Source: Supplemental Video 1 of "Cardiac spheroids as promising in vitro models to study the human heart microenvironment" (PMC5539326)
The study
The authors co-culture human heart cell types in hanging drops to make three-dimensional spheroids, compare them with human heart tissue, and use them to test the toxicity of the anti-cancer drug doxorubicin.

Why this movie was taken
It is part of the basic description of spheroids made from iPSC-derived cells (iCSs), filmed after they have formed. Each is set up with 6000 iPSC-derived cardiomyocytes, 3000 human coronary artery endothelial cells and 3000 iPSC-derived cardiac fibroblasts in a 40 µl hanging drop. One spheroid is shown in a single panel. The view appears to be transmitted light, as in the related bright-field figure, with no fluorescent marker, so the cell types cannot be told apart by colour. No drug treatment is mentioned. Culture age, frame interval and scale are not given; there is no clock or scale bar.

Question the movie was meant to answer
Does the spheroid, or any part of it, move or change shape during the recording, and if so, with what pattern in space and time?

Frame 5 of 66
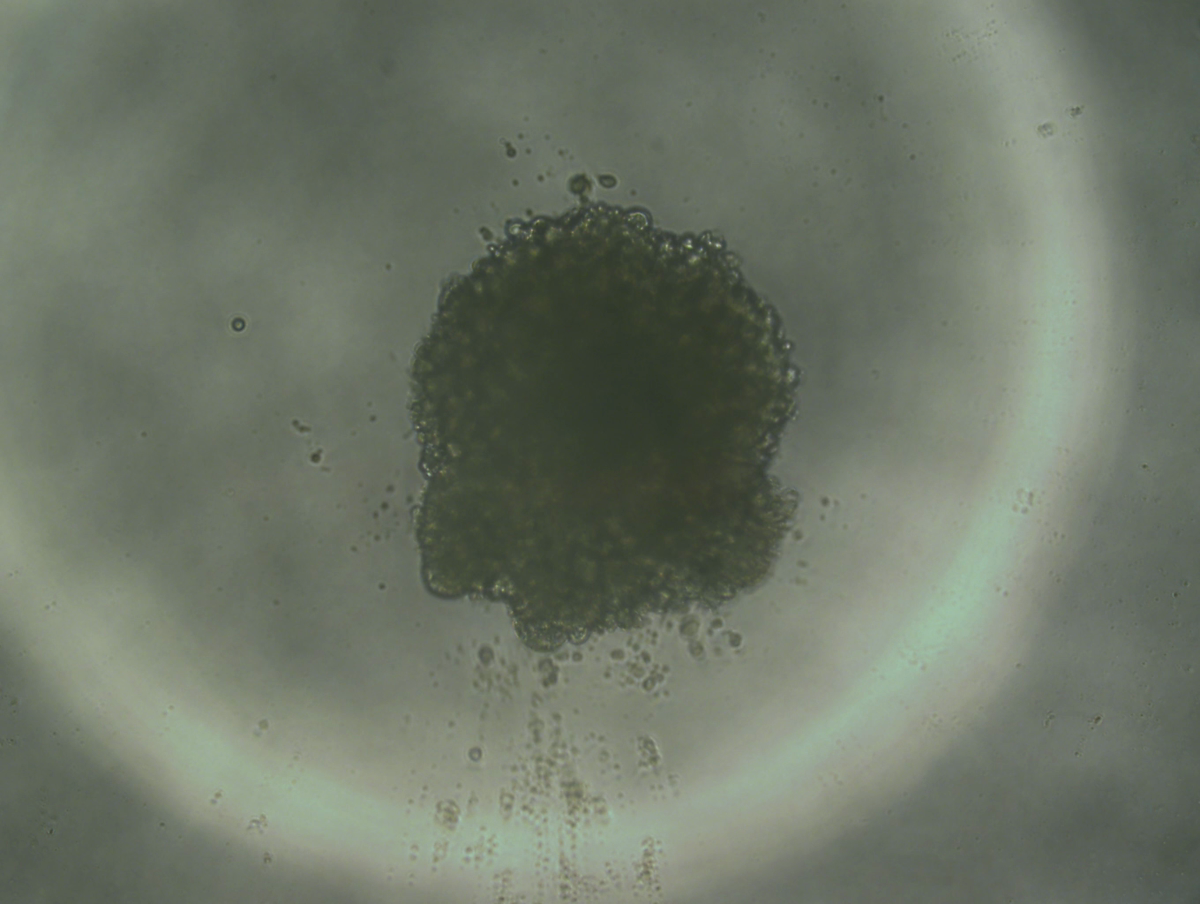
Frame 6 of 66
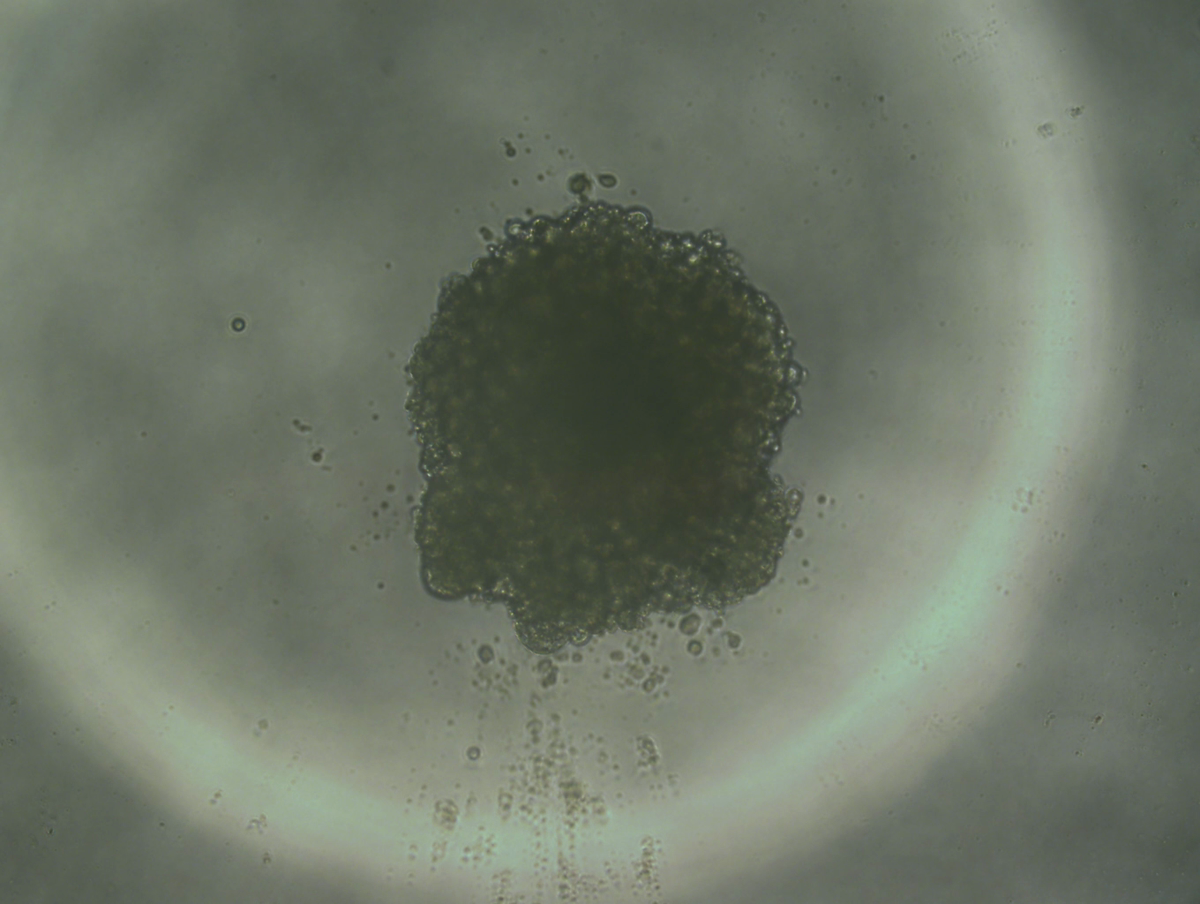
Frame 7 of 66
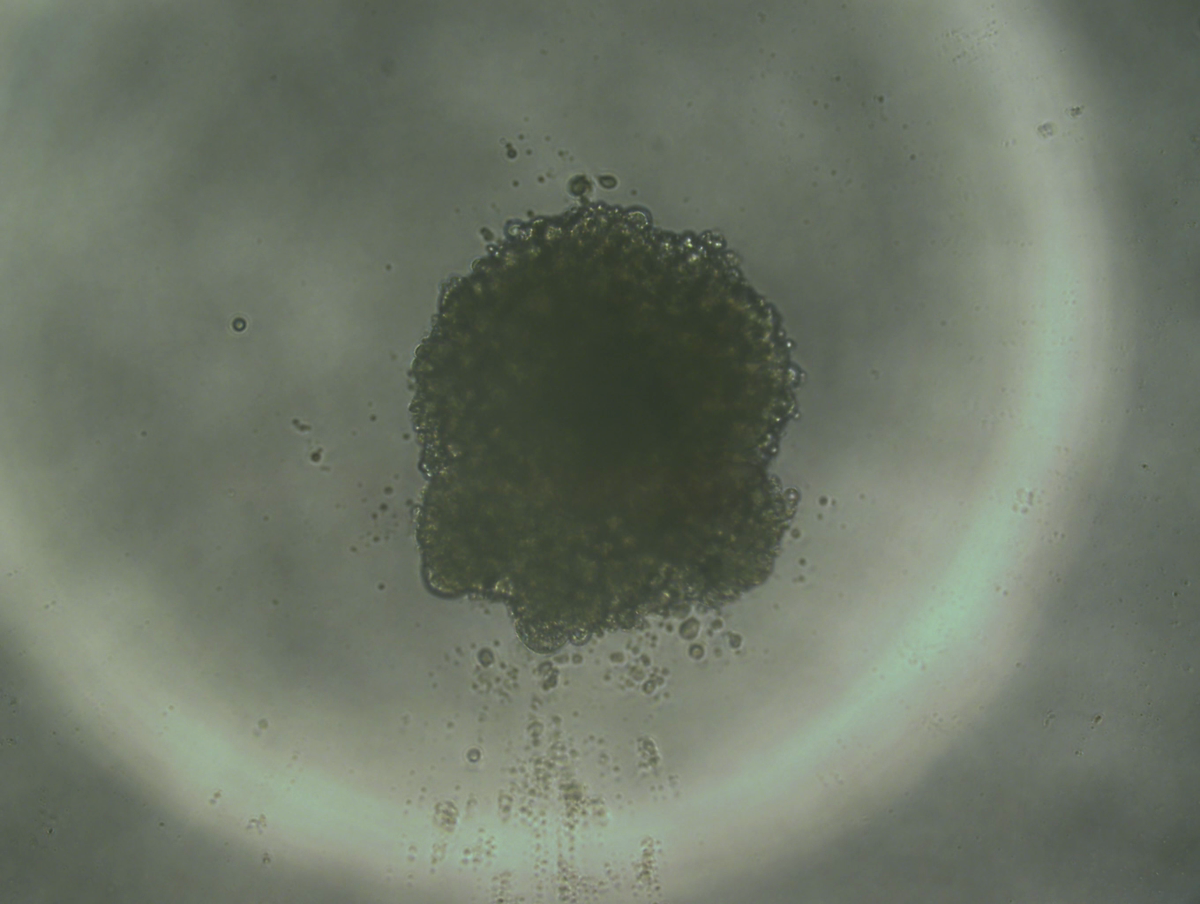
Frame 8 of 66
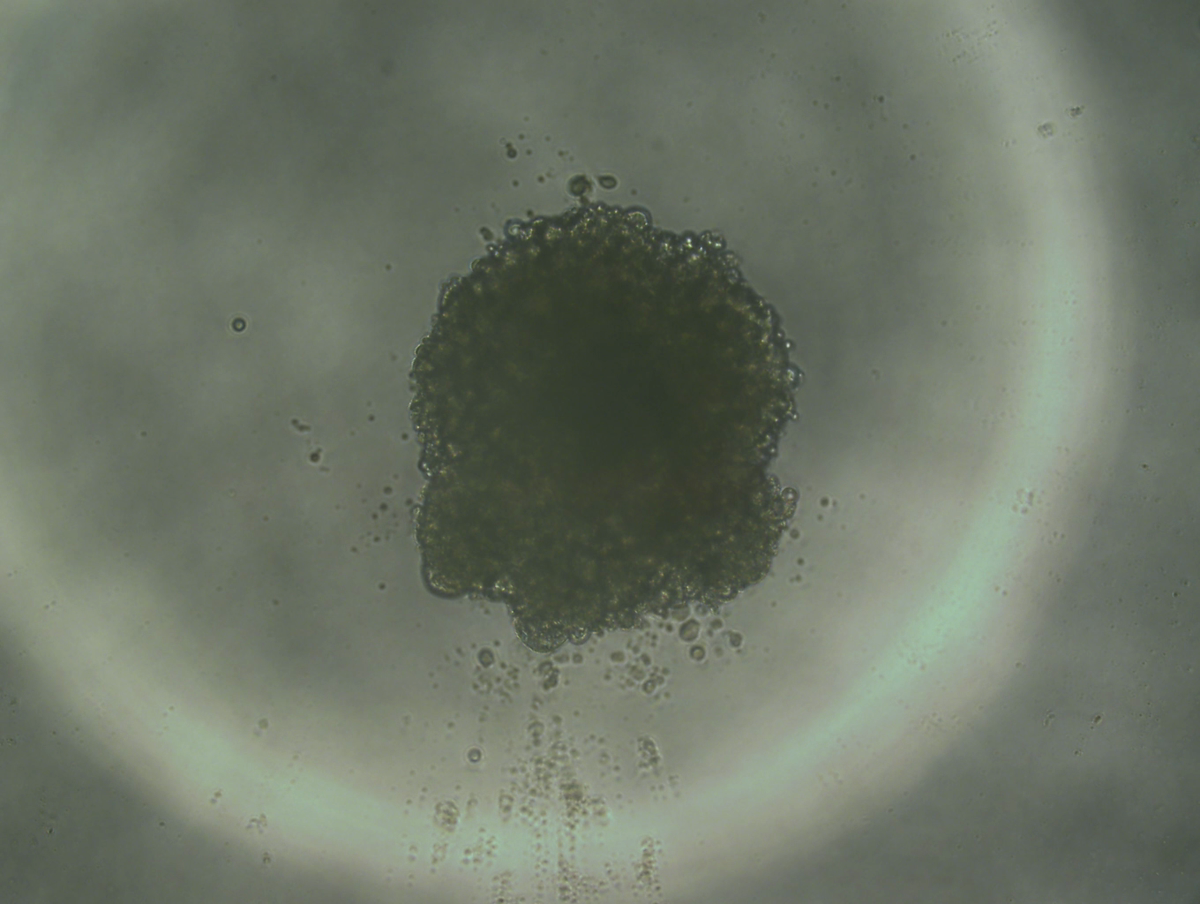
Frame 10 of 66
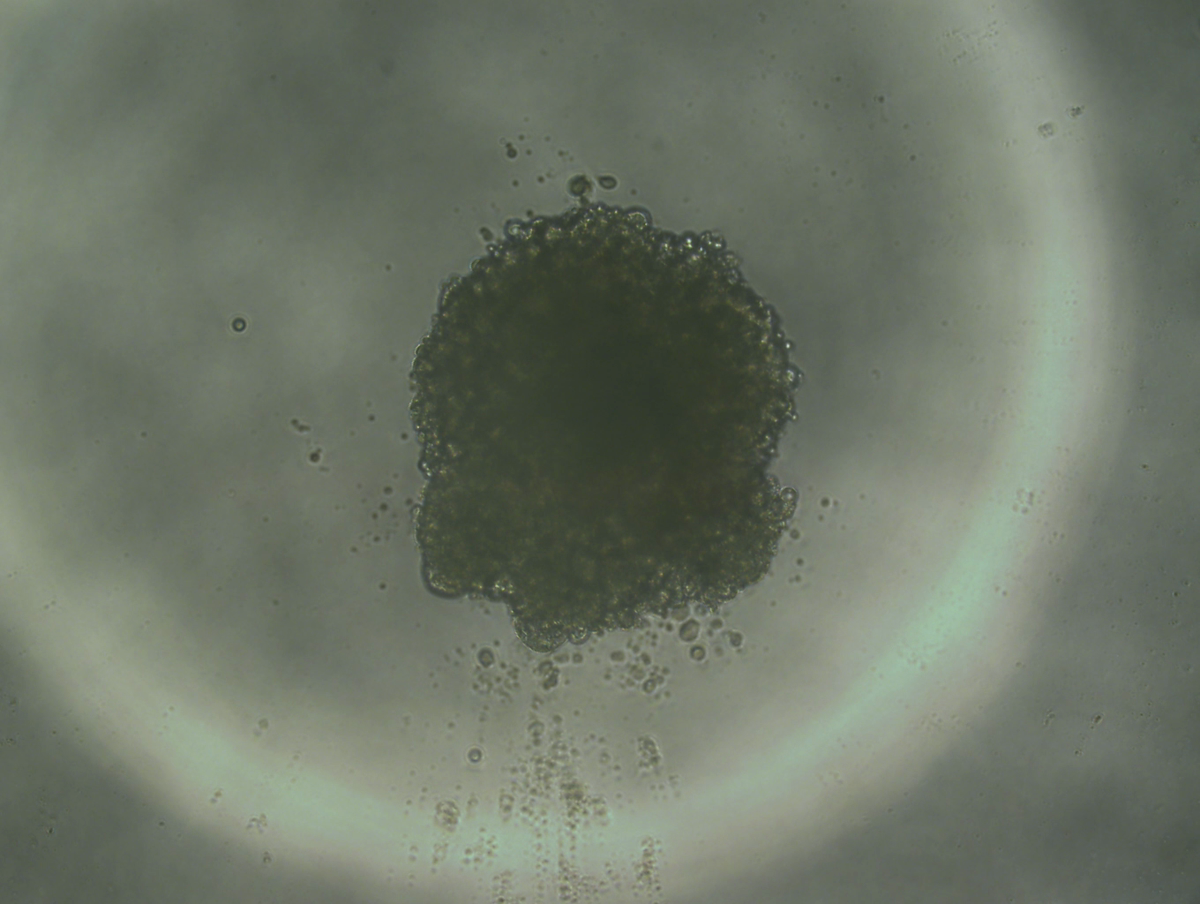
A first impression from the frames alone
The beating tissue spreads in every visible direction, with no visible axis shortening. Seen: at the peak of each beat (6, 32, 59) the lobe, both flanks, the domed end and the far tip all lie outside their resting positions. The earlier notes estimate about 2% wider and about 1% longer. The rim cells are sharp at these peaks, so this is not just defocus or motion blur. Established: contracting muscle is nearly incompressible, so spreading in the view plane calls for thinning out of it. Inference: the cardiomyocytes may shorten mainly along the line of view and flatten the spheroid, perhaps because it is anisotropic or rests on the curved drop surface. A contracting core that squeezes compliant tissue outward is the main alternative. An assay that scores a beat as a shrinking projected area would get the wrong sign here.

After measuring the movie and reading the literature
Beating heart spheroids widen rather than shrink
In all 8 beats of the 2 filmed heart-cell spheroids the projected outline grew by roughly 1.5 to 2.4%, while small patches inside shortened in one direction and stretched in the other; why this happens was not tested.

Heart muscle shortens when it beats, and spheroid assays often read this from the outline. The first reader saw the opposite: the spheroid spreads at each beat and no axis shortens. The decisive test of why, a side view, does not exist here, nor does a non-beating control.

The spreading is real in what was filmed: 8 of 8 beats in 2 of 2 spheroids. In Video 1 the area rises about 2.3% at frames 6, 32 and 59 against 0.1% in a null frame, and all 12 calipers are longer at each peak. The size depends on threshold, 1.1 to 2.5%, but rim tracking needs none and gives about 2 px outward on average against 0.03 px. In Video 2, five of five beats enlarge the tracked, hand-drawn outline by 1.6 to 2.2%; calipers, measured in three of them, all lengthen. Rim sharpness falls somewhat at the peaks, so the reader's remark on sharpness is too strong. Some debris moves toward the spheroids, which speaks against a change in magnification.

Two parts of the claim fail. Parts of the dome stay still and a notch moves in by about 1.9 px in every Video 1 beat. And shortening is visible inside: in six of six beats mapped, interior patches shorten by a median 1.2 to 1.5% in one direction and stretch across it. A synthetic dilation and a null frame do not produce this. Coarser affine fits missed it.

The cause is untested. I infer a patchwork of differently oriented muscle that pulls partly in the view plane and pushes tissue to the flanks. The core brightens slightly, as thinning would give, but two results go against simple flattening: interior divergence is near zero or slightly negative, and integrated optical density rises instead of staying constant. A core squeezing outer tissue remains a serious rival, though staining of other spheroids shows muscle to the margin.

The source paper reports only synchronous contraction and Fig. 1 shows formation. The nearest paper, a multi-angle study, shows that 2D contraction readings depend on orientation; later work with similar spheroids scores contracted against relaxed diameter. What is left as new is the sign of the area change and the hidden interior shortening. Muscle that bulges at nearly constant volume is expected physics, so I call it a new case of a known kind, useful as a caution for outline assays.

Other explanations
1. Contraction mainly along the line of view (the reader's version). For: area rises, core optical density falls 0.8-0.9%. Against: interior shortening and near-zero interior divergence in both movies. About 12% as sole cause. Deciding test, a side view, cannot be run here.
2. Contracting core squeezing compliant tissue outward. For: in Video 1 shortening lies round the dark core while the rim dilates, and the near-zero or negative interior divergence fits. Against: cTnT reaches the margin and non-myocytes form internal clusters, not a shell, though in other spheroids. About 20%; it overlaps with the favoured explanation.
3. Rocking, rolling or bodily lift. A rigid tilt cannot lengthen all 12 axes. Magnification should carry debris outward everywhere; debris below the Video 1 spheroid moves toward it and debris above the Video 2 notch moves in, although other debris, such as on the left of Video 2, moves out. It may add to the motion. About 7%.
4. Threshold, blur or focus artefact. Rim sharpness drops at the peak and area gain varies with threshold, but patch tracking gives the same sign with near-zero nulls. About 5%.
5. True volume gain by fluid entry. Integrated optical density +1% leaves it open; the fainter core does not need it. About 6%.

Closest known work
NEAREST, PMC10643565 (opened): cardiomyocyte clusters imaged at several angles and depths; displacement depends on orientation (about 20%) and plane, and 2D measurement is called ill-posed. Same lesson; differs in reporting displacement magnitude. What is left as new: the sign of projected area change, and interior shortening under an expanding outline, in 2 spheroids.
PMC11587612 (opened): later work with the same kind of spheroid, embedded in hydrogel; contraction scored as 'fractional shortening', % difference between contracted and relaxed diameter (3.7% controls, 9.5% preeclampsia). Direction is not discussed in the passages read, and I have not shown that its values are affected.
PMC6622471 (opened): cardiac organoids scored by fractional area change; sign at the peak not stated in the passages read.
PMC4922542 (opened): edge detection on one edge of attached tri-culture microtissues.
PMC5618030, PMC7033479, PMC7290967 (opened): moving-pixel or MUSCLEMOTION amplitudes.
PMC12079401, PMC9700778, PMC7968457 (opened): beat frequency, force or patch contractility; no area expansion found in the passages read.

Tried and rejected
Global thresholding of Video 2: the threshold cuts the body on an uneven background and gives false -15% areas and -20% axes; replaced by rim patch tracking on a hand-drawn outline. Single affine fits of the interior: positive on both axes in Video 1, not significant in Video 2; they average over opposite local strains. Coarse quadrant fits were suggestive only, so dense strain maps were made, with a synthetic control in Video 1 and a null frame in Video 2. Integrated optical density as a volume test: inconclusive, it rose about 1%. The dark centre of Video 1 has too little texture to track. Beat rate in real time was not attempted, as no frame interval is known.

